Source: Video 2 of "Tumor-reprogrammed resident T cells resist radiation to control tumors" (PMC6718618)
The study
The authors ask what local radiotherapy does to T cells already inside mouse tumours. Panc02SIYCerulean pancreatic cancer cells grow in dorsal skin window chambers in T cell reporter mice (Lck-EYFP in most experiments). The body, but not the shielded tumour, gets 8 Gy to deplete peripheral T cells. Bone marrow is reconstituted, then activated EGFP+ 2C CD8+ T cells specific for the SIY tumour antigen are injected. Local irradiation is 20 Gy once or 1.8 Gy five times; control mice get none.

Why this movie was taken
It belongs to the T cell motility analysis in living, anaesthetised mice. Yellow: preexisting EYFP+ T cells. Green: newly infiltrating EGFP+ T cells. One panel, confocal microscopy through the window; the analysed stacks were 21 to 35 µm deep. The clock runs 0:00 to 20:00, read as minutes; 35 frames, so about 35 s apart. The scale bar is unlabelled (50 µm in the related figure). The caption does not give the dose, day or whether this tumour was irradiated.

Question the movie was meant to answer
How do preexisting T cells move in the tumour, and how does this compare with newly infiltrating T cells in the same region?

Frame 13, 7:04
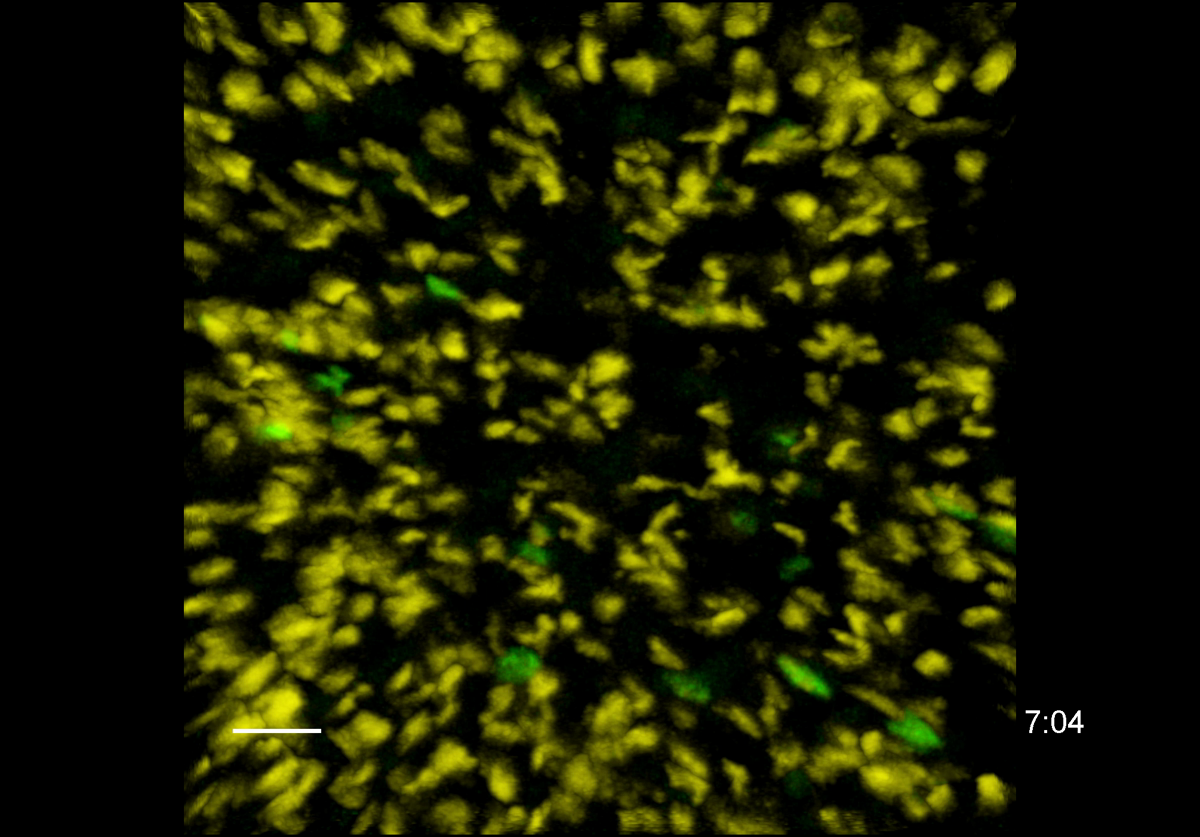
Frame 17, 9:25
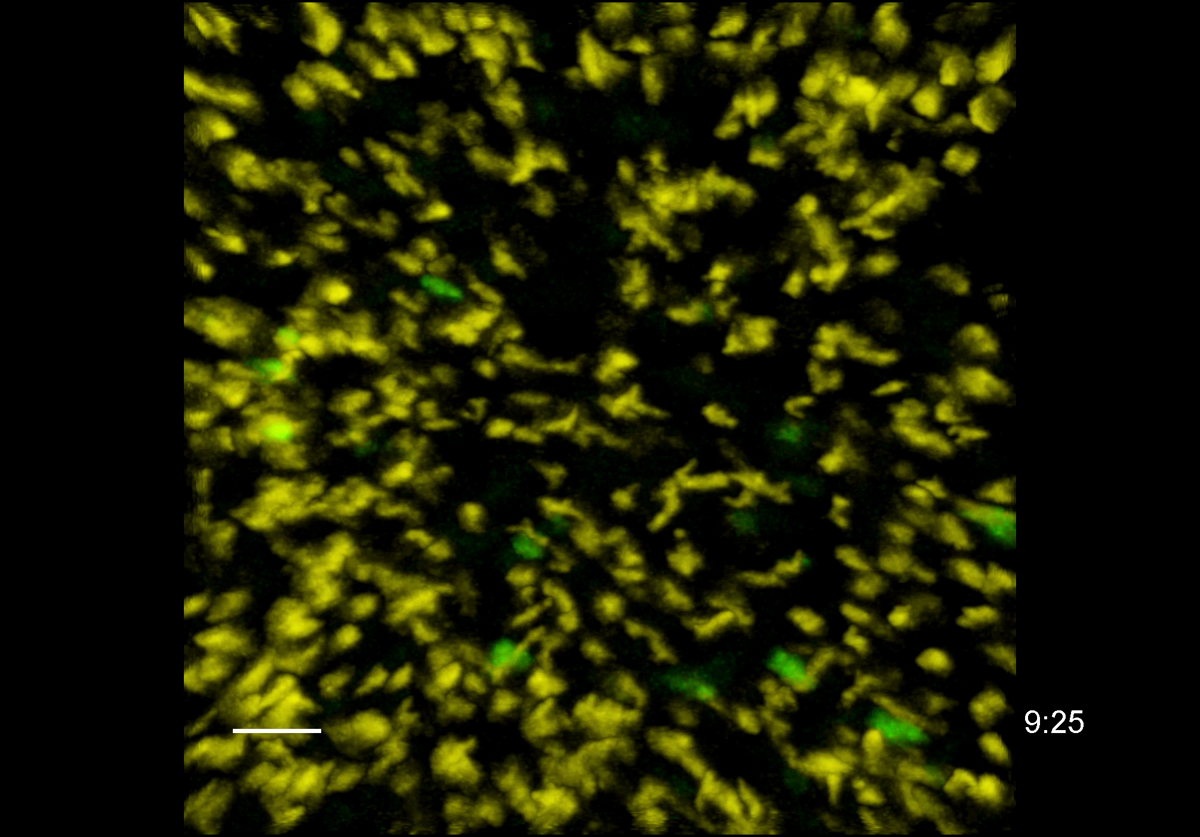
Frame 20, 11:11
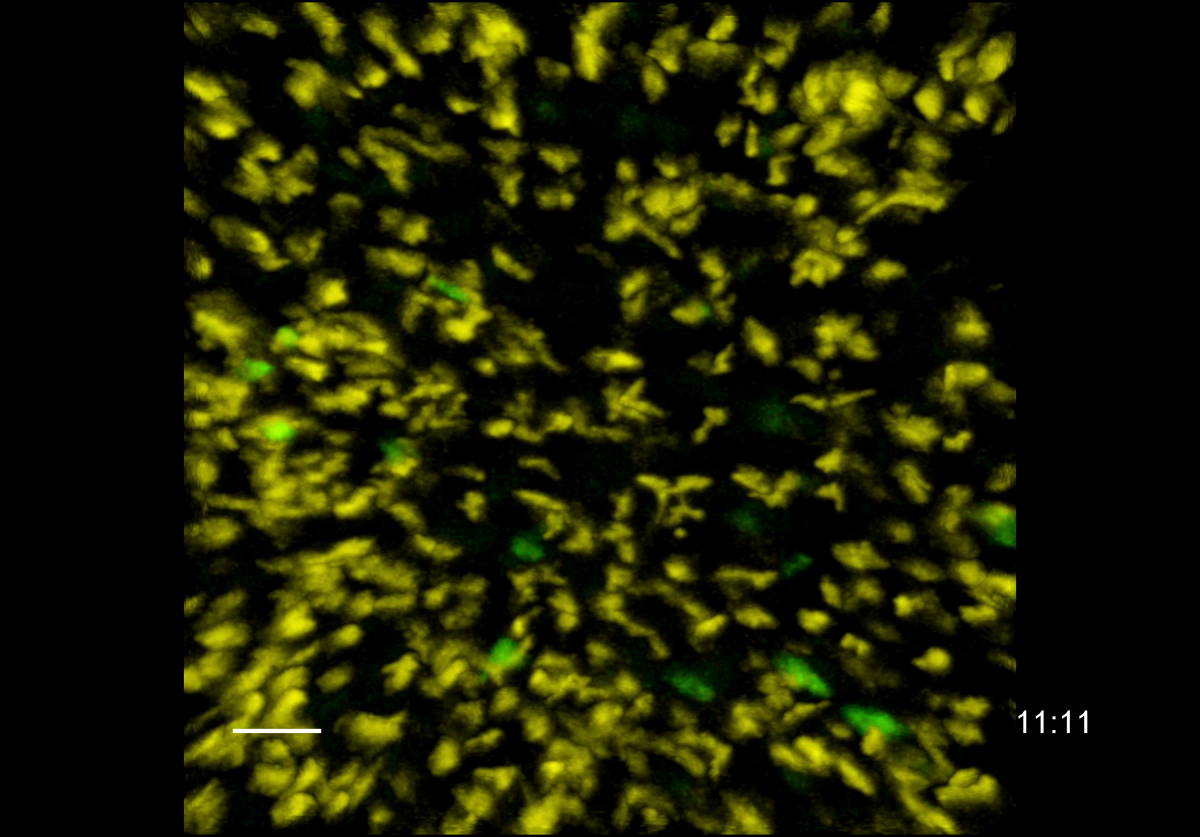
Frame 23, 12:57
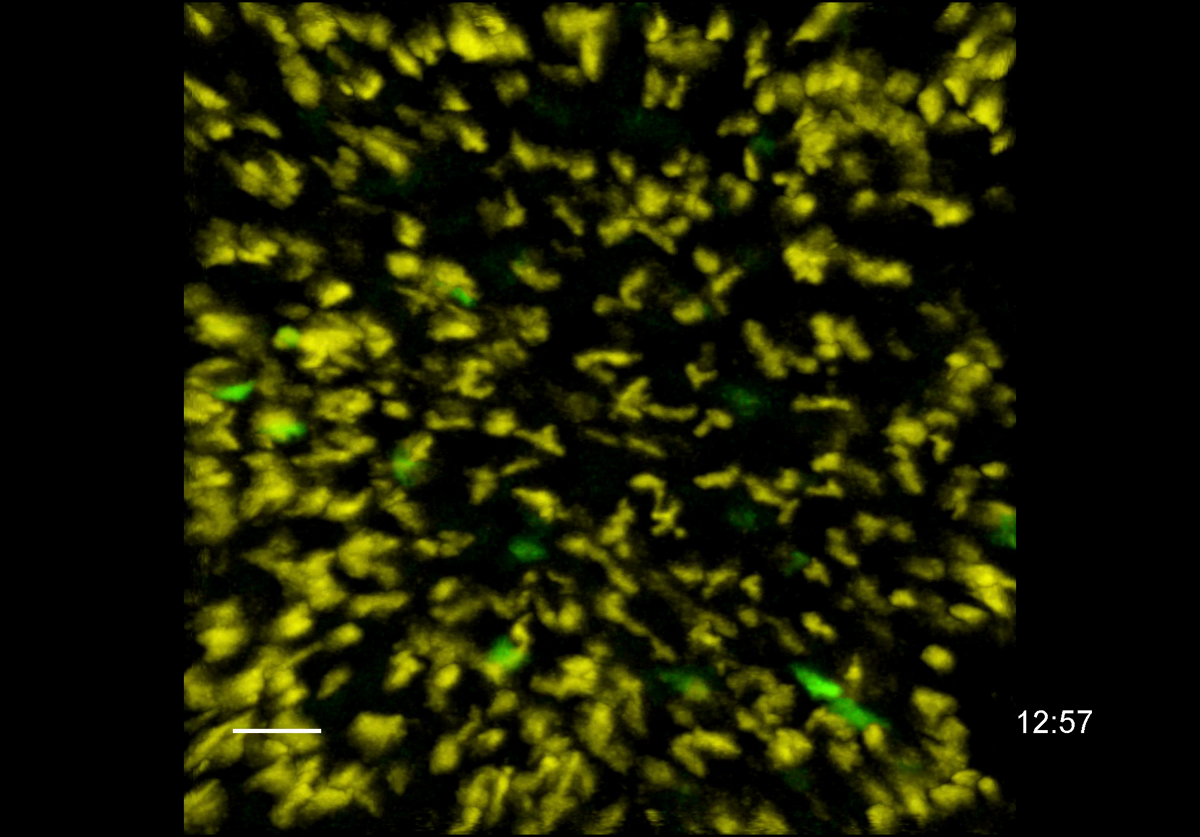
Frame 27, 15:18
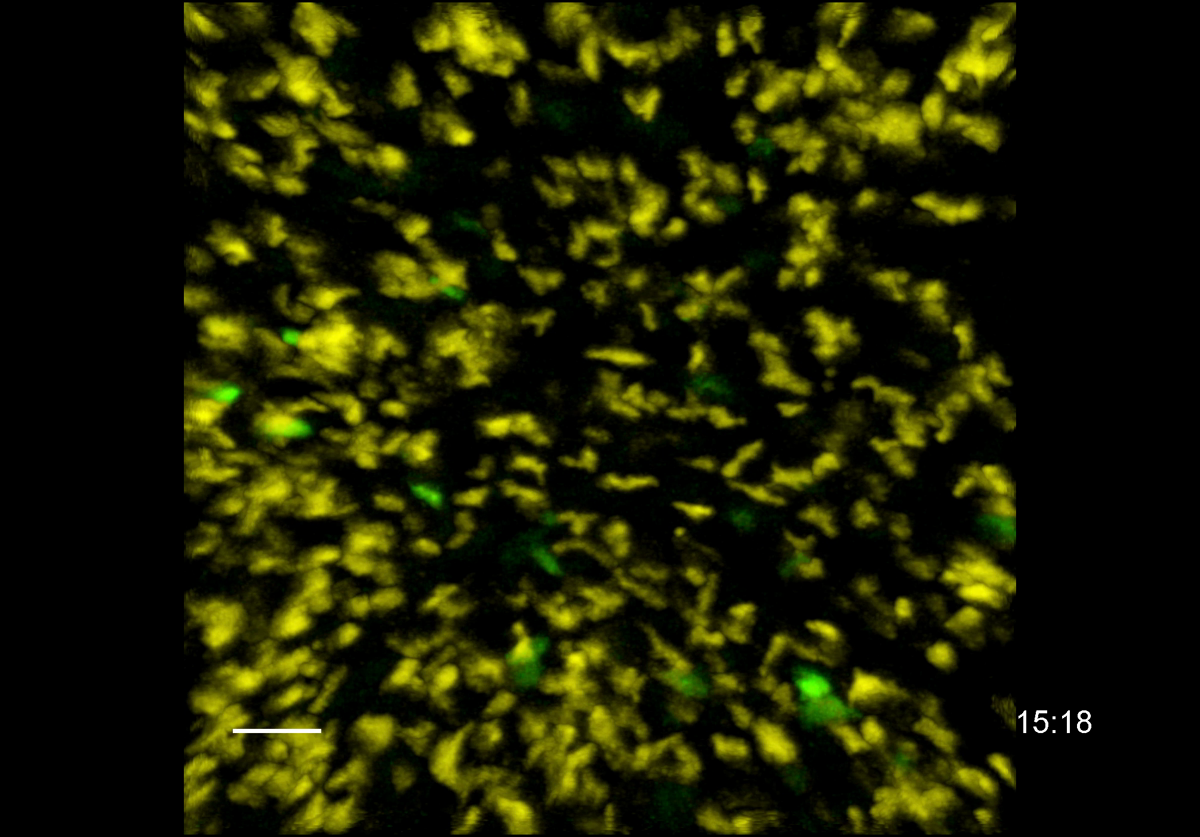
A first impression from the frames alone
Preexisting T cells gather beside an anchored newcomer, form a second cluster nearby, then open up and disperse. Frames: the round EGFP+ cell hardly moves. EYFP+ bodies beside it converge (about frames 17-20), become a plump mass (22-27) and loosen from 29. A second mass forms beyond it by 26-27 and opens into a ring by 31, then breaks up. The newcomer stays on the rim of the first mass throughout. Established knowledge: T cells can swarm toward antigen-presenting cells, dying cells or chemokine released by engaged CTLs. Inference: the anchored newcomer, or an unlabelled cell next to it, may be a brief recruitment focus for the older T cells, which would be cross-talk between the two generations. Chance crowding or depth overlap is the main alternative.

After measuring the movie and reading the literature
Older T cells crowd briefly near stationary newcomer
In a mouse tumour, long-resident T cells bunched up for about five minutes beside one stationary newly arrived T cell, but comparable bunches formed away from newcomers and 20 near-stationary newcomers showed no average pull on their neighbours, so recruitment by the newcomer is not supported.

Preexisting T cells (EYFP+) are crowded and crawling here; newcomers (EGFP+) are few. The first reader saw older cells gather beside a stationary newcomer, a second bunch form nearby, and both disperse, and proposed the newcomer as a recruitment point.

What is seen. The description holds. The newcomer shifts about 6 µm in 20 minutes. Beside it, EYFP+ signal rises by roughly half, bodies merge into a plump mass in frames 22-28, and the signal is back to its earlier level by frame 35. Some cells were there beforehand. The second mass peaks at frame 29, opens and breaks up; its peak is ordinary.

Does the newcomer draw cells in? Not detectably. During build-up, flow on the newcomer is outward and flow at the mass is at the 69th percentile of the field; the same test flags 8 of 8 implanted attractions. Over 20 near-stationary newcomers in two movies, inflow is average, with 2 of 20 above the 95th percentile where 1 is expected. Strong bunching events are no more often near green cells (23 of 56) than random positions are (46%). The bright mass at top right opens into an arch without a newcomer in contact.

What speaks the other way. In Movie 1 a mass grows beside one near-stationary newcomer, with inflow at the 97th percentile in a window chosen afterwards. One such case among 20 is within chance, but it keeps the recruitment idea alive at a low probability. Pure chance crowding is also not fully adequate: the movie has three peaks above anything in 12 brightness-matched simulations of non-interacting cells, and its fluctuations last longer. Only one of these three touches a newcomer. Edge stretch in the rendered view could raise such peaks, and so could adhesion or an unlabelled focus; the movie cannot separate these, since depth and the other channels are missing.

Source and literature. In what I read, the paper uses these movies for speed and arrest only. The nearest paper opened reports CTL-driven recruitment by CCL3/CCL4; bystander clustering near activated antigen-presenting cells and arrest in monocyte clusters are also published.

Verdict. The brief bunching is real in the pixels. Its link to the newcomer is one contact in one field and is not supported as cause.

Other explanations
1. Adhesion or gathering on an unlabelled structure (antigen-presenting cell, dying cell, matrix gap), newcomer as bystander or also held there (about 30%). For: three peaks above all 12 simulations; longer-lived fluctuations; masses opening into arches or rings. Against: no unusual inflow at mass 1. Cause untested: tumour and myeloid channels are not in the movies.
2. The newcomer recruits older T cells (about 7%). For: contact throughout. In Movie 1 the box beside one near-stationary newcomer rises from about 108 to 164, inflow is 0.51 µm/min on the newcomer and 0.58 at the mass in frames 17-25 (97th percentile, window chosen after the growth was seen), mean inflow along its track is at the 96th percentile, and its EYFP+ surround is at the top of the null. A second anchored newcomer of this movie abuts another bright mass (x 284, y 414). Against: outward flow at the newcomer in question and no average effect over 20 newcomers. One of them, (743, 522), also reaches the 97th percentile of inflow although its surround is sparse (10th percentile).
3. Depth overlap or shape change as the sole cause (about 3%; also part of the best reading). For: radial stretch; red signal at the newcomer falls from about 150 to 76 between frames 22 and 25, as if an overlapping EYFP+ cell moved off it. Needs the z stacks.

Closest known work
Nearest opened: PMC7669268 (selected passages). CTLs engaging cognate targets recruit distant T cells through CCL3/CCL4, including polyclonal CD8+CD44+ cells. Same: the recruitment idea. Differs: tumouroids in collagen over hours, with directed migration measured; here no unusual inflow at this site.
PMC6825240 (opened, selected passages): memory CD8+ T cells cluster near activated antigen-presenting cells by CXCR3, without cognate antigen; fixed spleen sections.
PMC8442869 (opened, selected passages): memory CD8+ T cells arrest on antigen in monocyte clusters where non-cognate cells are also enriched; live spleen, infection.
PMC4866325 (not opened; search abstract): CD4+ memory clusters with antigen-presenting cells in skin.
What is left as new: only that brief, minutes-long bunches of preexisting T cells are visible in these two tumour movies; their cause is open.

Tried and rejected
- My first report said that Movie 1 has no counterpart and left the lower-right newcomer unexamined. It does show a growing mass beside it; corrected.
- I first read the simulation as reproducing the peaks. That held only for runs dimmer than the movie; 12 runs matched for brightness fall short.
- Event counts in a check were redone with the scale bar masked.
- The window chosen by the first reader puts the mass 1 rise at the 99th percentile; allowing any lag gives the 96th (intensity) or 77th (area).
- Optic flow averages 2.6 µm/min, below the published means of about 4-8, so it underestimates speed; checked by implanted attraction.
- A first newcomer track jumped to another green cell at frame 17; redone.

